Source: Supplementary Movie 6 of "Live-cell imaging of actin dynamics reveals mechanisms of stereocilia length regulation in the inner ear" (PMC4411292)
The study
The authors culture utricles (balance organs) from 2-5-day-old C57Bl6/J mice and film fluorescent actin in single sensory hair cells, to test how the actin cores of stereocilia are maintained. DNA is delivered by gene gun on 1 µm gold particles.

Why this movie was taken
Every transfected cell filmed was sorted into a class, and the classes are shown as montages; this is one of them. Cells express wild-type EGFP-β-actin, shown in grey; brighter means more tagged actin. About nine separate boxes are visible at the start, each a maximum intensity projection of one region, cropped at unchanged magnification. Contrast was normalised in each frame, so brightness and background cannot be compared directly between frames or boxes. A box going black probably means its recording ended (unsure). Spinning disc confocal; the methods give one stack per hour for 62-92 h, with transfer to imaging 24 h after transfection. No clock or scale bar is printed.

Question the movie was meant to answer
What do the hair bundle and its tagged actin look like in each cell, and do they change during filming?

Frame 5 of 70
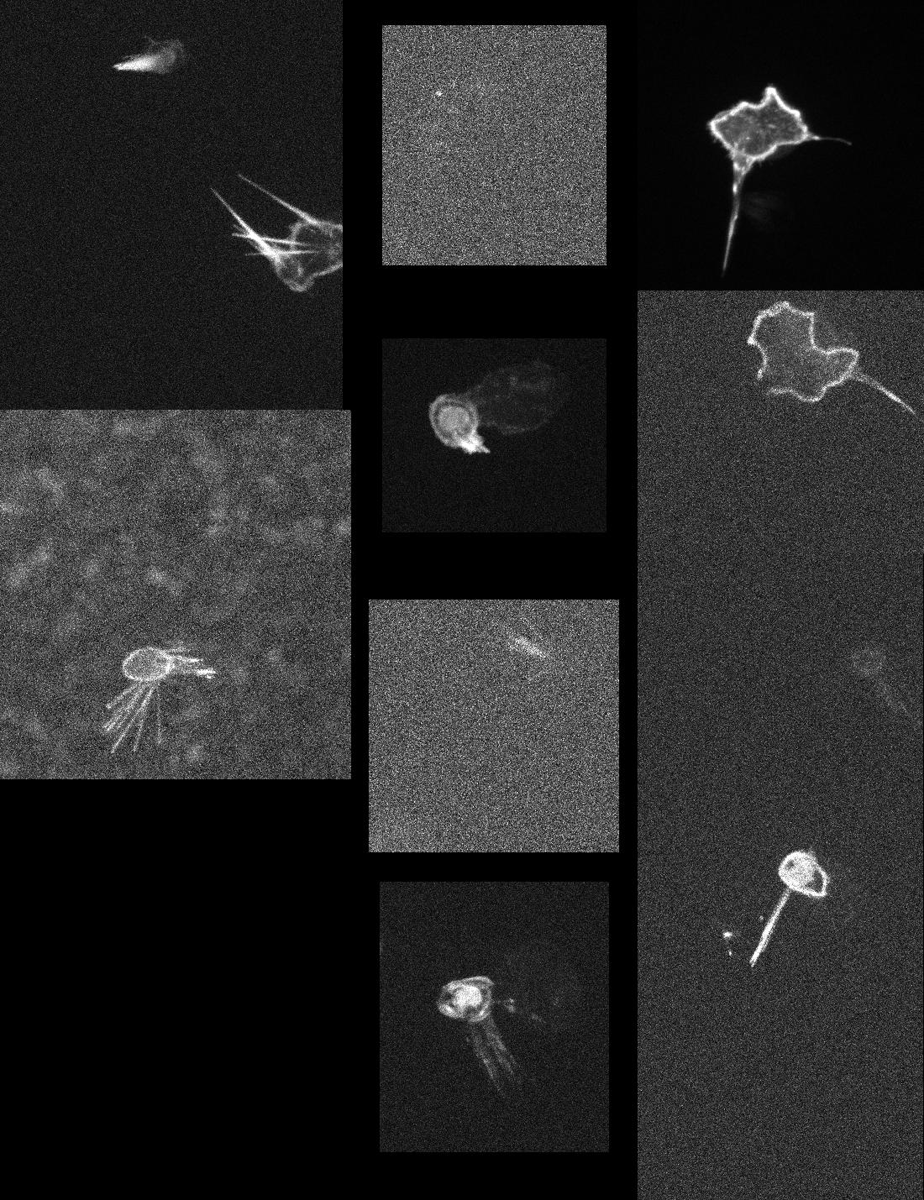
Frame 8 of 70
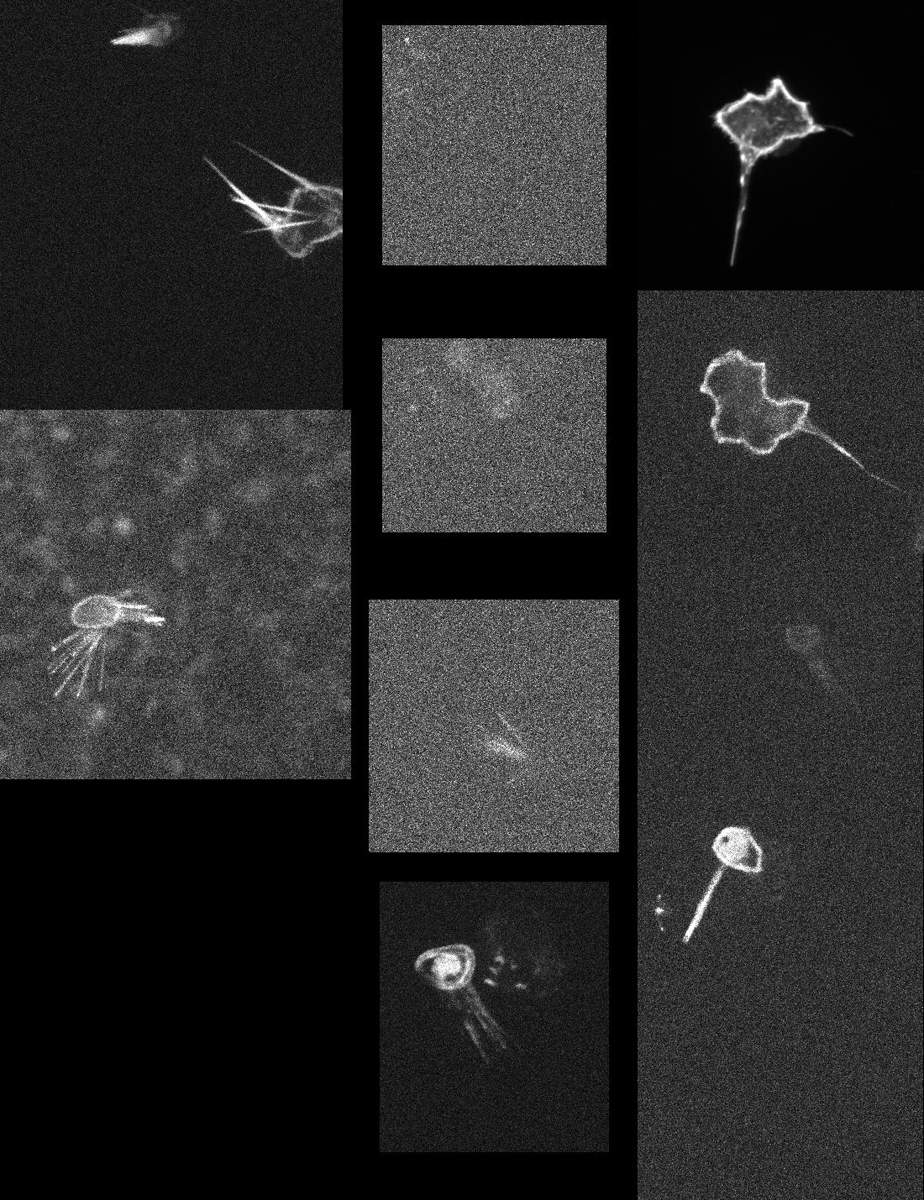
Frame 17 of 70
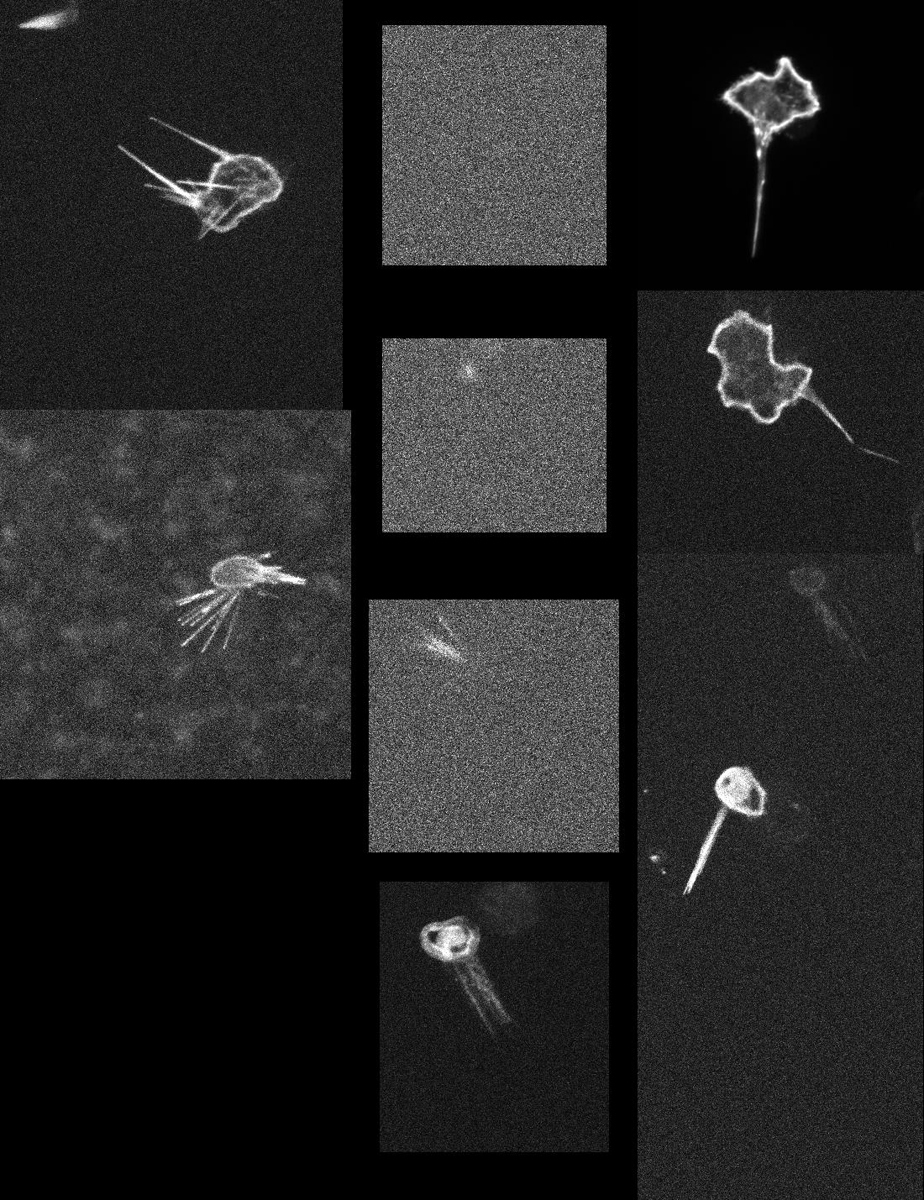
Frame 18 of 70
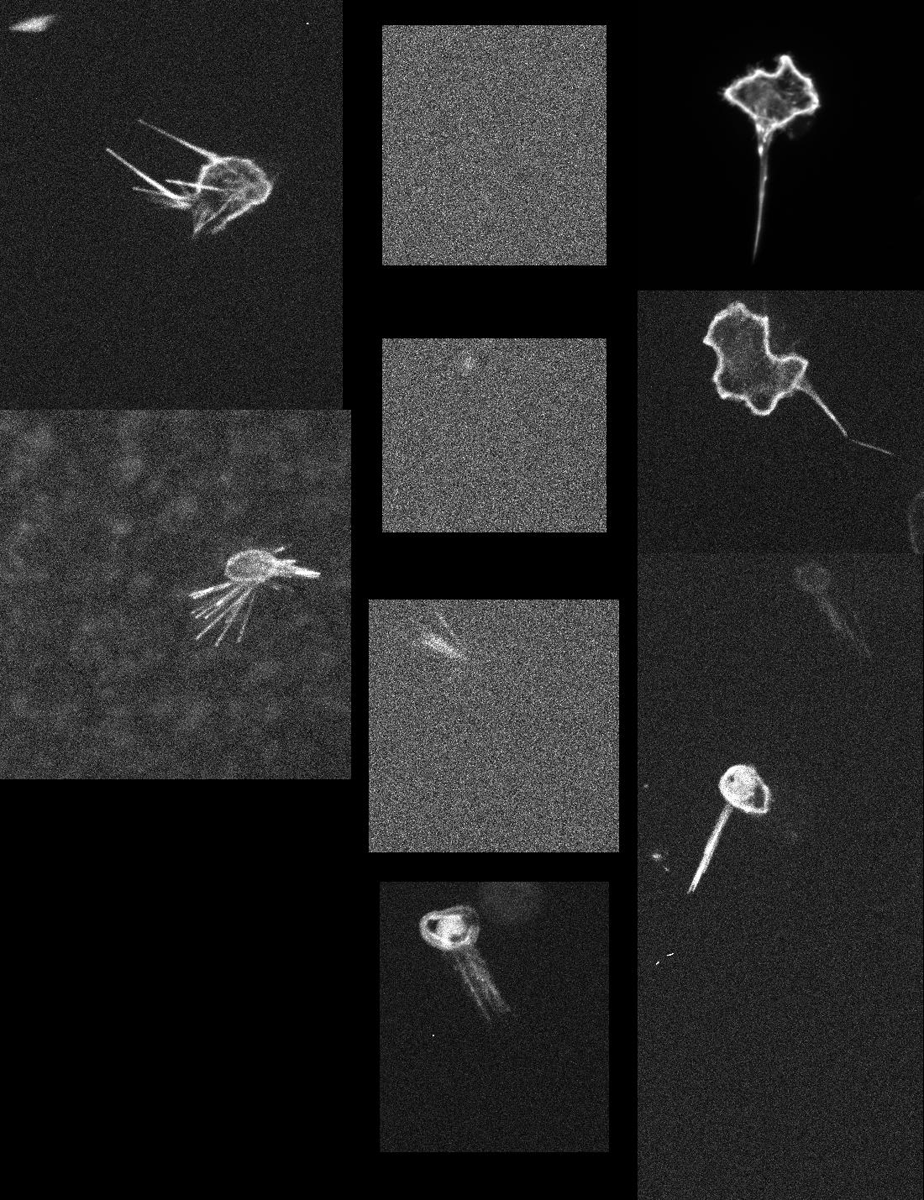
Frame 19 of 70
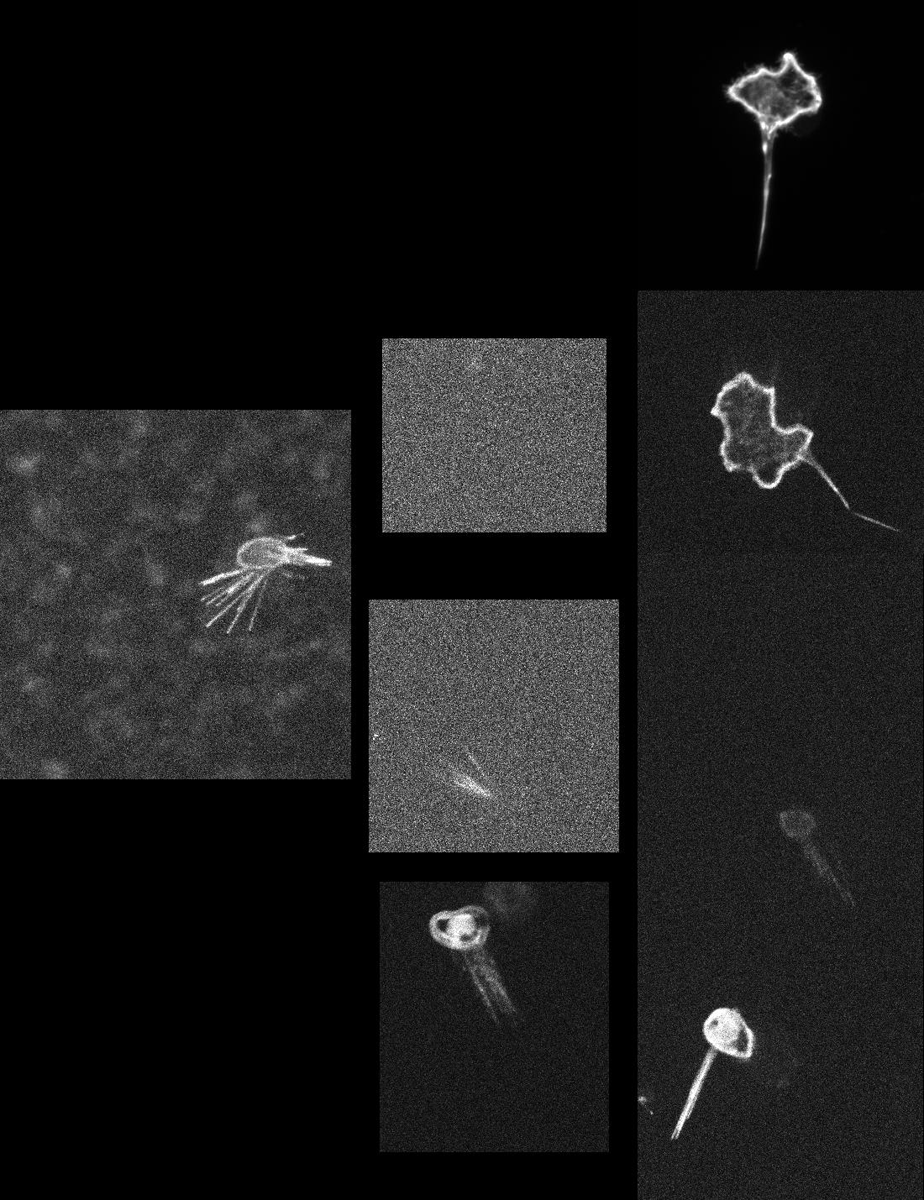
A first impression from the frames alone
Actin puncta grow into rods and long straight bars in a presumed cell body, then vanish within about two hours. Seen: puncta multiply and thicken (frames 6-10), long straight rods join them (frames 10-14), then all organised actin is gone by frames 16-17, leaving smooth haze. Established: stressed or energy-depleted cells in other systems can form cofilin-actin rods. Inference: a stress-rod response before failure of the cell body, or ectopic bundling by hair-cell crosslinkers. The mass could be a neighbouring cell.

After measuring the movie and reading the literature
Actin bars fill a collapsing ear cell
In one damaged balance-organ cell (1 of 3 cells in which bars were seen), tagged actin gathered over about ten frames into granules and long straight bars in a dim body beside the hair bundle; the body then shrank and lost its bars and about three quarters of its measured signal within two to three frames, for a cause that was not tested.

The hair cell in the lowest middle box of Movie 6 was filed by the authors as damaged. Nothing in the movie tests what its actin bars are made of, what caused them or whether the cell was alive, so only the time course is firm. Beside the bright apex lies a dim rounded mass in which bright actin structures accumulate and then disappear. Structured area rose, with small dips, from 37 px at frame 2 to 461 at frame 10 and about 1,500 at frame 15, then fell to 105 and 0 in the next two frames. Background and apex brightness stayed level, so display normalisation is not the cause.

Three details change the first reader's story. Puncta are present by frame 2 and thicken into granules; the long bars arise as separate faint lines from frame 9, so growth of puncta into rods is not shown. Disappearance coincides with collapse: at frame 15 the mass shrinks, a bar swings to a new angle and the mass presses against the apex; by frame 17 about three quarters of its measured signal is gone and a smooth, shrinking ball is left. The box edge hides part of it, but the later, mostly visible remnant has no bars. Finally, the apex and stereocilia stay about ten more frames.

The body is probably the hair cell's own, as no second apical outline is visible and a neighbouring box shows a soma on the same side joined by a neck. A dark gap in frames 9-13 and the surviving apex leave doubt.

The counts are small and partly adverse. Bars were seen in three cells: this one and two in Movie 4, where they last tens of frames without collapse. Bars were lost at collapse in 1 of 3. Of three collapses looked at closely, long bars preceded 1, and the apex long outlasted the body in 1. The full sequence occurred in 0 of 4 other movies. Bars therefore do not predict death.

Ectopic bundling in an injured, actin-overexpressing soma is my preferred account, at about even odds. Cofilin-actin stress rods, the nearest opened precedent, remain possible; timing argues only weakly against them. Drug-treated cochlear hair cells can also take actin bundles into the cytoplasm.

The passages read do not describe the event. Fig. 3c shows phalloidin-overlapping rods in one fixed damaged cell without comment; Figs 1 and 4 show no such bars. This is a real, partly repeated observation of a known kind and of modest interest.

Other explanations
Mechanisms: 1) Cofilin-actin stress rods, about 25%. FOR: appear before collapse; known stress response, quickly reversible. AGAINST: Dictyostelium rods start within 5 min of azide, though neurons also show slow induction, about 6 h to half-maximum, so timing is weak evidence; Movie 4 bars persist; no marker. Fig. 3c rods overlap phalloidin-stained rods, but in another, fixed cell and possibly stray stereocilia. 2) Stereocilia or their cores drawn into the cell, about 5%. FOR: straight bars. AGAINST: the cell's visible stereocilia stay in place. 3) Cortical contraction in cell death alone, about 5%: fits frames 15-17, not the build-up. 4) Focus, scaling or cropping artefact, under 5%: see details. 5) Something else, about 10%. Separate question of ownership: a second transfected cell beside or under this one, about 25%, compatible with mechanisms above. FOR: gap in frames 9-13; surviving apex. AGAINST: no second apical outline or bundle; contact in frames 2-6 and 16-24.

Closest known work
Nearest opened: PMC8635511 (passages read): cytoplasmic actin-cofilin rods in stressed Dictyostelium form, last and come apart through shorter bundles and dots. Same: transient cytoplasmic actin bars under stress. Differs: organism, minutes not hours, loss on recovery in a living cell, cofilin identified, phalloidin-negative. PMC4321040 (passages read): staurosporine makes mouse cochlear hair cells resorb stereocilia actin bundles into the cytoplasm without death. Same: actin bundles in a hair-cell body. Differs: drug, cochlea, fixed tissue, bundle lost. Not opened, listings only: PMC3997518 (neuronal cofilin rods, fast or slow), PMC12006845 (GFP-actin expression gives nuclear actin rods in Drosophila oogenesis), PMC3203848 and PMC4920178 (Hirano bodies). PMC4411292 is the source. LEFT AS NEW: live time course of bars forming in utricular hair-cell bodies (3 cells), with loss at collapse in one.

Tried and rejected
Per-frame rescaling: rejected, background and apex stable in frames 1-17. Loss by leaving the box: rejected as sole cause, remnant mostly visible at frames 20-22. Defocus: unlikely. First body window was crude and replaced by segmentation, whose lower border is a straight cut that may clip a few pixels. The bright-object measure did find visible bars in the Movie 4 cell (longest 67-71 px, frames 28-36), but its apex tracker took a wrong object or failed at frames 20, 24 and 48-56; those rows are discarded. Other cells with brief spots or patches: bottom-right cell of Movie 6 at frames 42 and 58 without collapse; somata in Movies 1 and 2: granules alone do not predict death. Searches for rods or 'cytocauds' in hair-cell bodies gave no direct match; non-open older papers may exist.

